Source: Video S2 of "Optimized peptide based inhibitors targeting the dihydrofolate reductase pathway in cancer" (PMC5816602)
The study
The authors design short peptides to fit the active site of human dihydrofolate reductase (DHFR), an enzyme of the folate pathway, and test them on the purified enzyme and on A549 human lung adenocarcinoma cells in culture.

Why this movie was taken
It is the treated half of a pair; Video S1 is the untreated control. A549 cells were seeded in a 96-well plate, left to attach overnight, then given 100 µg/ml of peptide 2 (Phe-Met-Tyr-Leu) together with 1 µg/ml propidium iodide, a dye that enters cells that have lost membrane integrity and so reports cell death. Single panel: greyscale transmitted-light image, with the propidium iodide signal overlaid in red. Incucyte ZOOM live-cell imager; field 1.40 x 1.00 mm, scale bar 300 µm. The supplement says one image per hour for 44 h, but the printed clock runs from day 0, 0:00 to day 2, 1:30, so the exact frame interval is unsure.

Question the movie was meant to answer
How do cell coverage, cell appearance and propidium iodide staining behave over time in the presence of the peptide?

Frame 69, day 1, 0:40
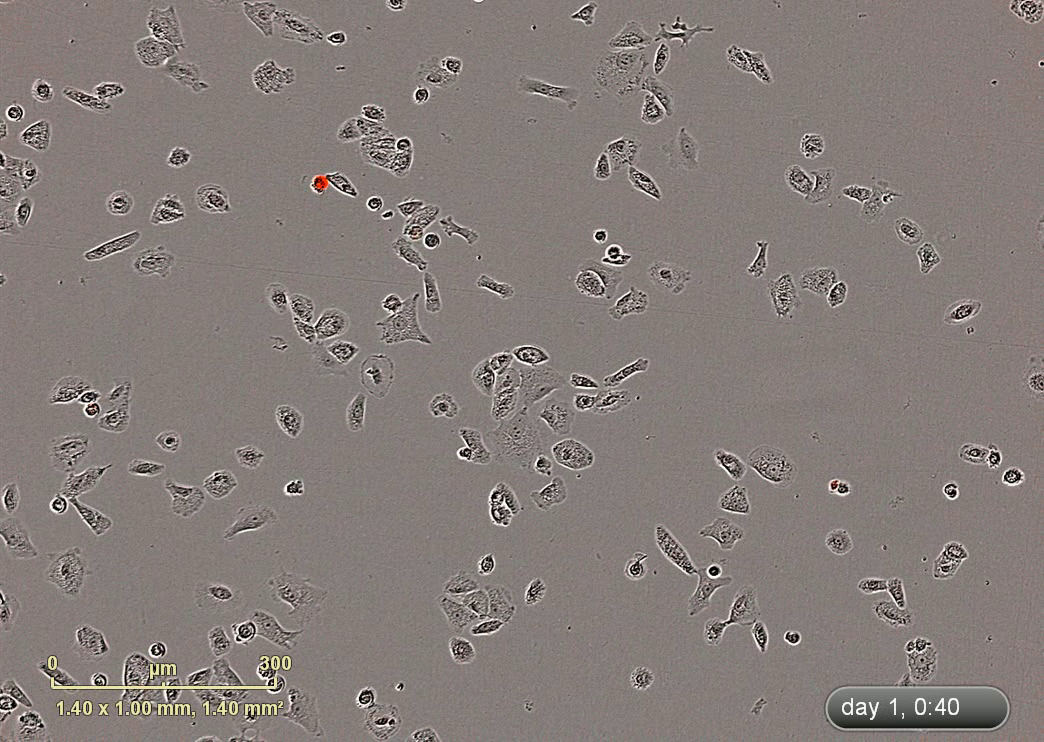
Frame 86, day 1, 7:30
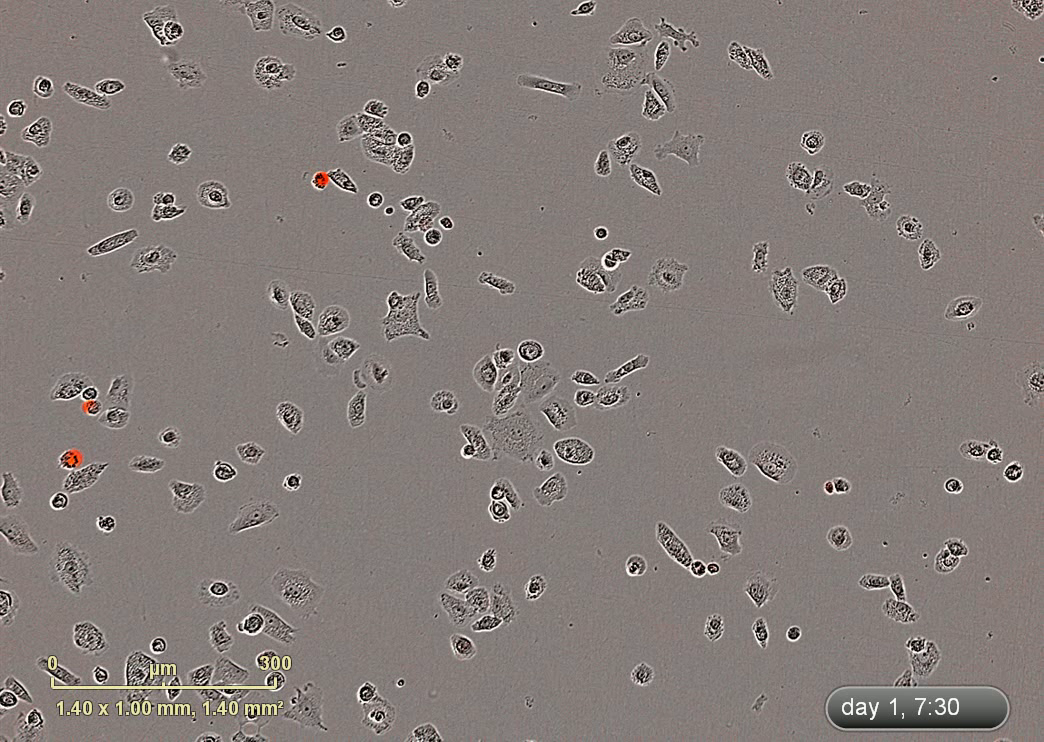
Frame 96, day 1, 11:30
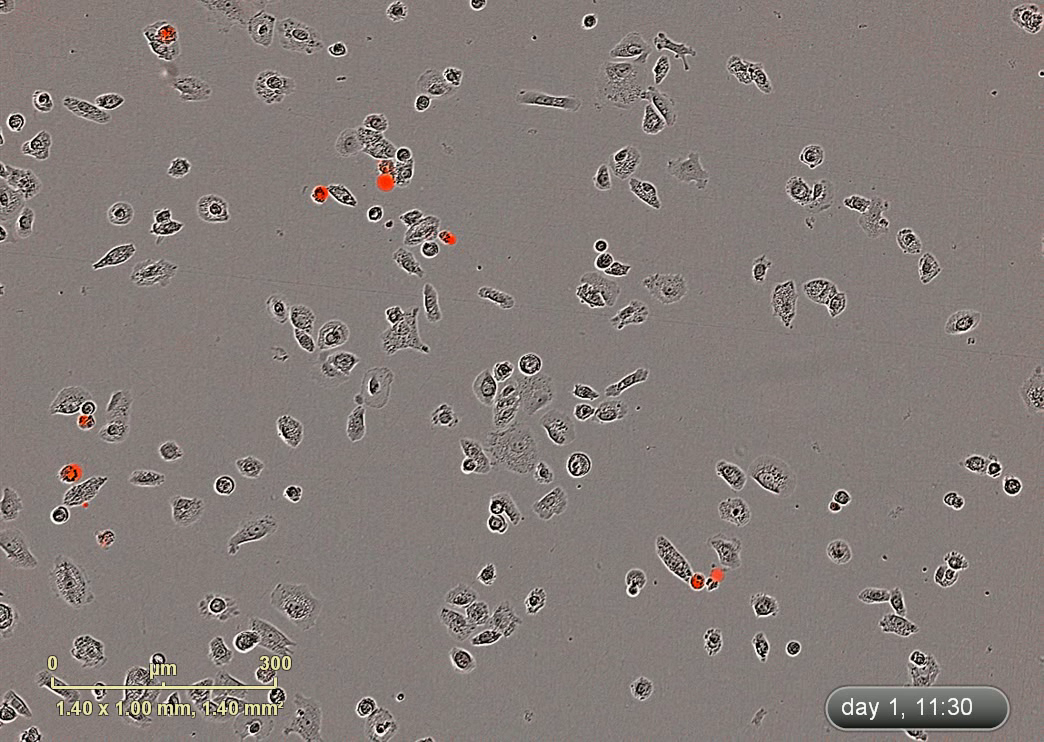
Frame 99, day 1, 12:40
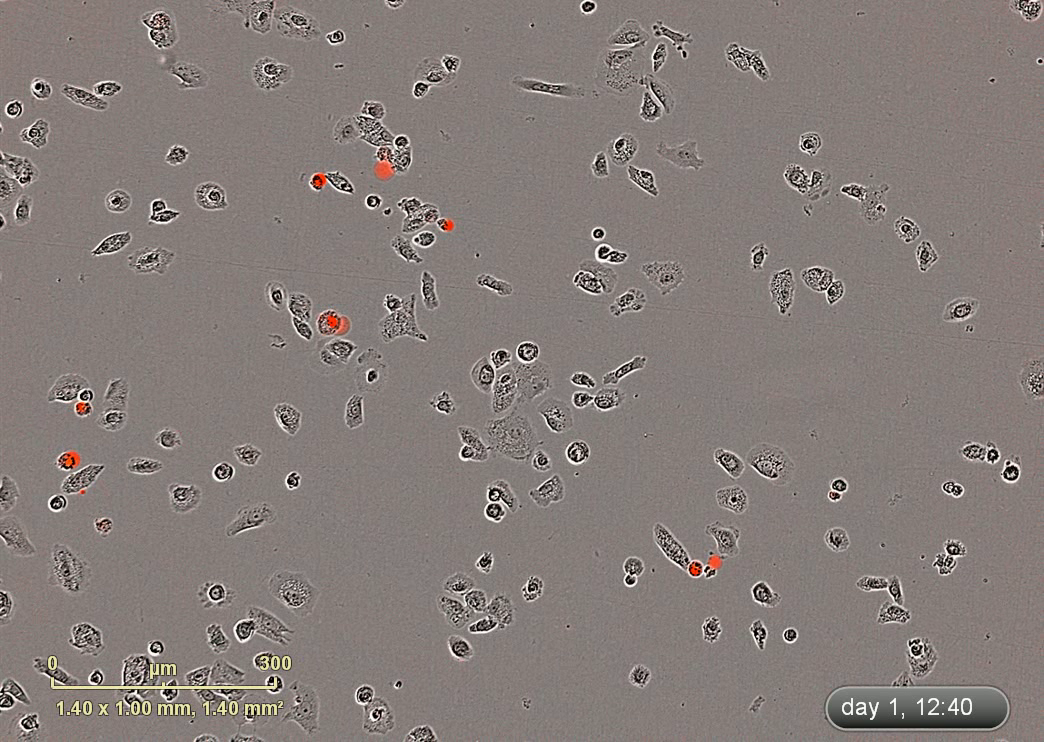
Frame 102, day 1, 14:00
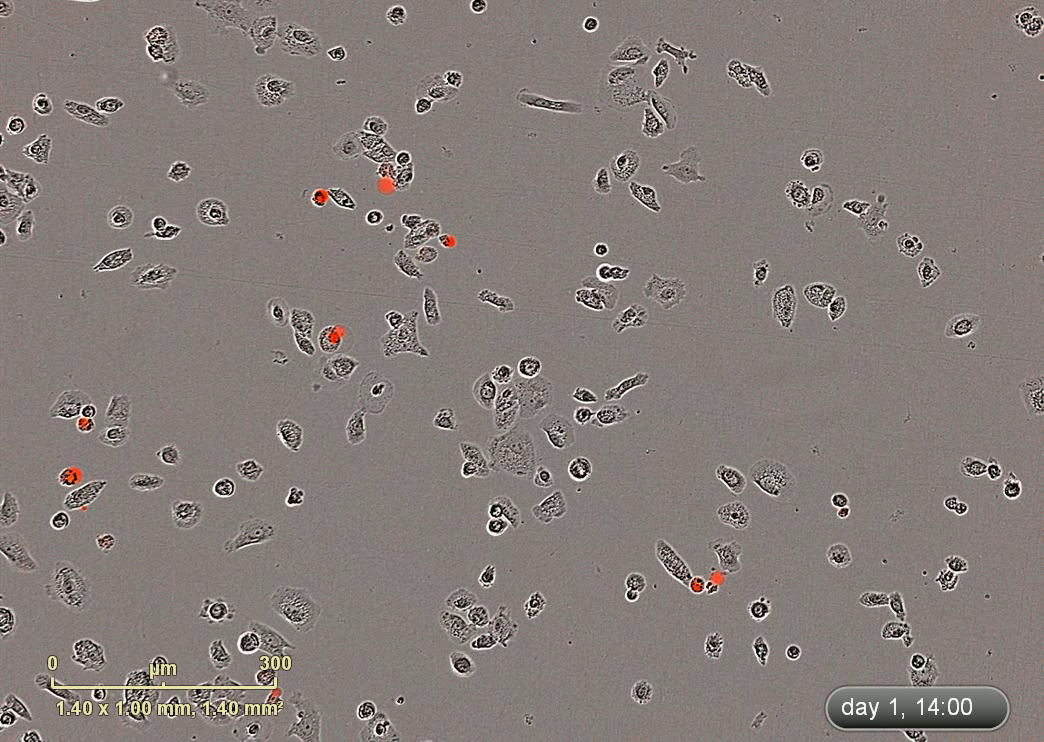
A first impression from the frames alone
One cell repeatedly loses and rebuilds a clear lamella around a collapsed dark centre for over a day without taking up propidium iodide. Seen: the sheet changes between a complete ring, a ragged skirt, a one-sided lobe and nearly no sheet, then returns to a ring or broad skirt. Examples are a ring at day 1 12:00, broken at 12:40, continuous by 13:30, lobes only at day 2 0:40, and a full sheet at 1:00. The dark centre stays compact and the lobe direction changes. No other cell in the close-up does this as clearly. Established: cells can alternate lamella extension and contraction through actin and RhoA/ROCK activity. Inference: the organelle-rich cytoplasm has collapsed around the nucleus while an organelle-poor lamella stays excitable. The cell may be in a long stressed state that is neither healthy nor dead, and area or dye readouts would misclassify it.

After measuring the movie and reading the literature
A cell's flickering skirt resembles untreated cells' behaviour
One peptide-treated lung cancer cell drew its contents into a small dark centre yet kept withdrawing and re-spreading a thin skirt for over a day without taking up the death dye; its edge moved about as much as the edges of untreated cells, whereas most of its treated neighbours' edges had gone quiet.

What could not be tested comes first. Nothing labels actin, Rho, microtubules or organelles, frames are about 20 minutes apart, and there is one well per condition. Cause, mechanism and any link between the peptide and this cell's state therefore remain open.

The observation is real. After drift correction the cell can be followed through all 132 frames. It begins spread, granular and moving. At frames 48-53 its contents condense into a dark streak, and for the remaining ~31 hours it sits almost still with a small dark centre and a thin skirt. The skirt shrinks to lobes and re-forms, often within one frame. The edge moves 4.9 um per frame against 1.7 um for a rounded cell. No dye signal rises above background. No fixed rhythm was found; the apparent spectral peak is slow drift.

The untreated movie changes the meaning. One untreated cell with a compact body and thin sheet sends lobes to changing sides for 30 frames, then rounds up and divides. A second alternates between ring and bare body on successive frames. With one automatic measure and equal search radius, the edge step was at least 20% of radius in 44 of 60 untreated objects, but in 2 of 70 and 5 of 77 treated objects at two periods; medians are 0.24, 0.11 and 0.11. The target scores 0.21 and 0.19. It stands out only against treated neighbours, and lies below the untreated median. The flickering skirt is thus better read as normal activity retained than as a new activity gained. The census includes some mis-centred patches and crowded cells, which raise the untreated values.

Some measurements go the other way. The target's whole outline varies more than the dividing control cell's (SD 4.0 against 1.6-2.8 um), though half of the untreated objects reach 3 um. Its core is smaller than that cell's (698 against 1061 um2), though close to the second control's (773 um2). I did not see a day-long dark centre in untreated cells, but did not score any for a whole day. Two other treated cells may be similar; one clear case cannot tie the state to the peptide.

The paper reports confluence, viability and dye counts only. Repeated appearance and retraction of lamellipodia is known (PMC3914813), as are spontaneous Rac/Rho cycles in carcinoma cells (PMC10724141). What is left as new is one cell in which a collapsed body and an active edge coexist. The idea that area or dye readouts misclassify such cells was not tested.

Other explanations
(1) A distinct linked state, body collapse with an excitable lamella, caused by the peptide: ~15%. For: condensation appears after ~16 h of treatment; the state lasts ~31 h; possible second treated cells with dark centre and ring (x 277, y 325, later rounding; x 223, y 605). Against: 1 clear cell of 70 and 77 treated objects, and most treated edges are quiet, so the peptide does not commonly produce it. (2) Microtubule or vimentin collapse with bleb-like lobes (smooth grey lobes, frames 122, 129): ~5%, untested. (3) Slow apoptosis: ~3%; dye-excluding and still rebuilding to the end, later death not excluded. (4) Focus change or a sliding neighbour: ~2%; neighbours are unchanged in the same frames and the rounded-cell floor is 1.7 um. (5) Jitter: tested by registration and rejected.

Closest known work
Nearest opened: PMC3914813 (passages): lamellipodia repeatedly appear and retract in all directions, with whole generation-collapse cycles of about 10 min. Same behaviour; no drug, no condensed centre, no day-long record. PMC10724141 (opened in passages): spontaneous Rac/Rho protrusion-retraction cycles in A431 cells; same behaviour with sensors, different cell line, no collapse. PMC10778383 (opened in passages): perinuclear vimentin goes with edge blebbing in HT1080 cells; resembles dark centre plus lobes, but marker-based. PMC7380942, PMC11378911, PMC7339229: search abstracts only, not opened. Left as new: only the coexistence, in one treated cell, of a condensed still body with an active lamella for about 31 h.

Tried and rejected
Fixed rhythm. First outline threshold, inflated by a neighbour, replaced. Whole-field flicker map did not separate the cell. An early hand-picked comparison used different search radii for treated and untreated cells (32 vs 48 px), so it is replaced by the equal-radius census. A first census was contaminated by debris and rerun with a 14 um size floor. Core area of the second treated cell merged with its neighbour, unusable. A check ran out of memory and was rerun as a check.

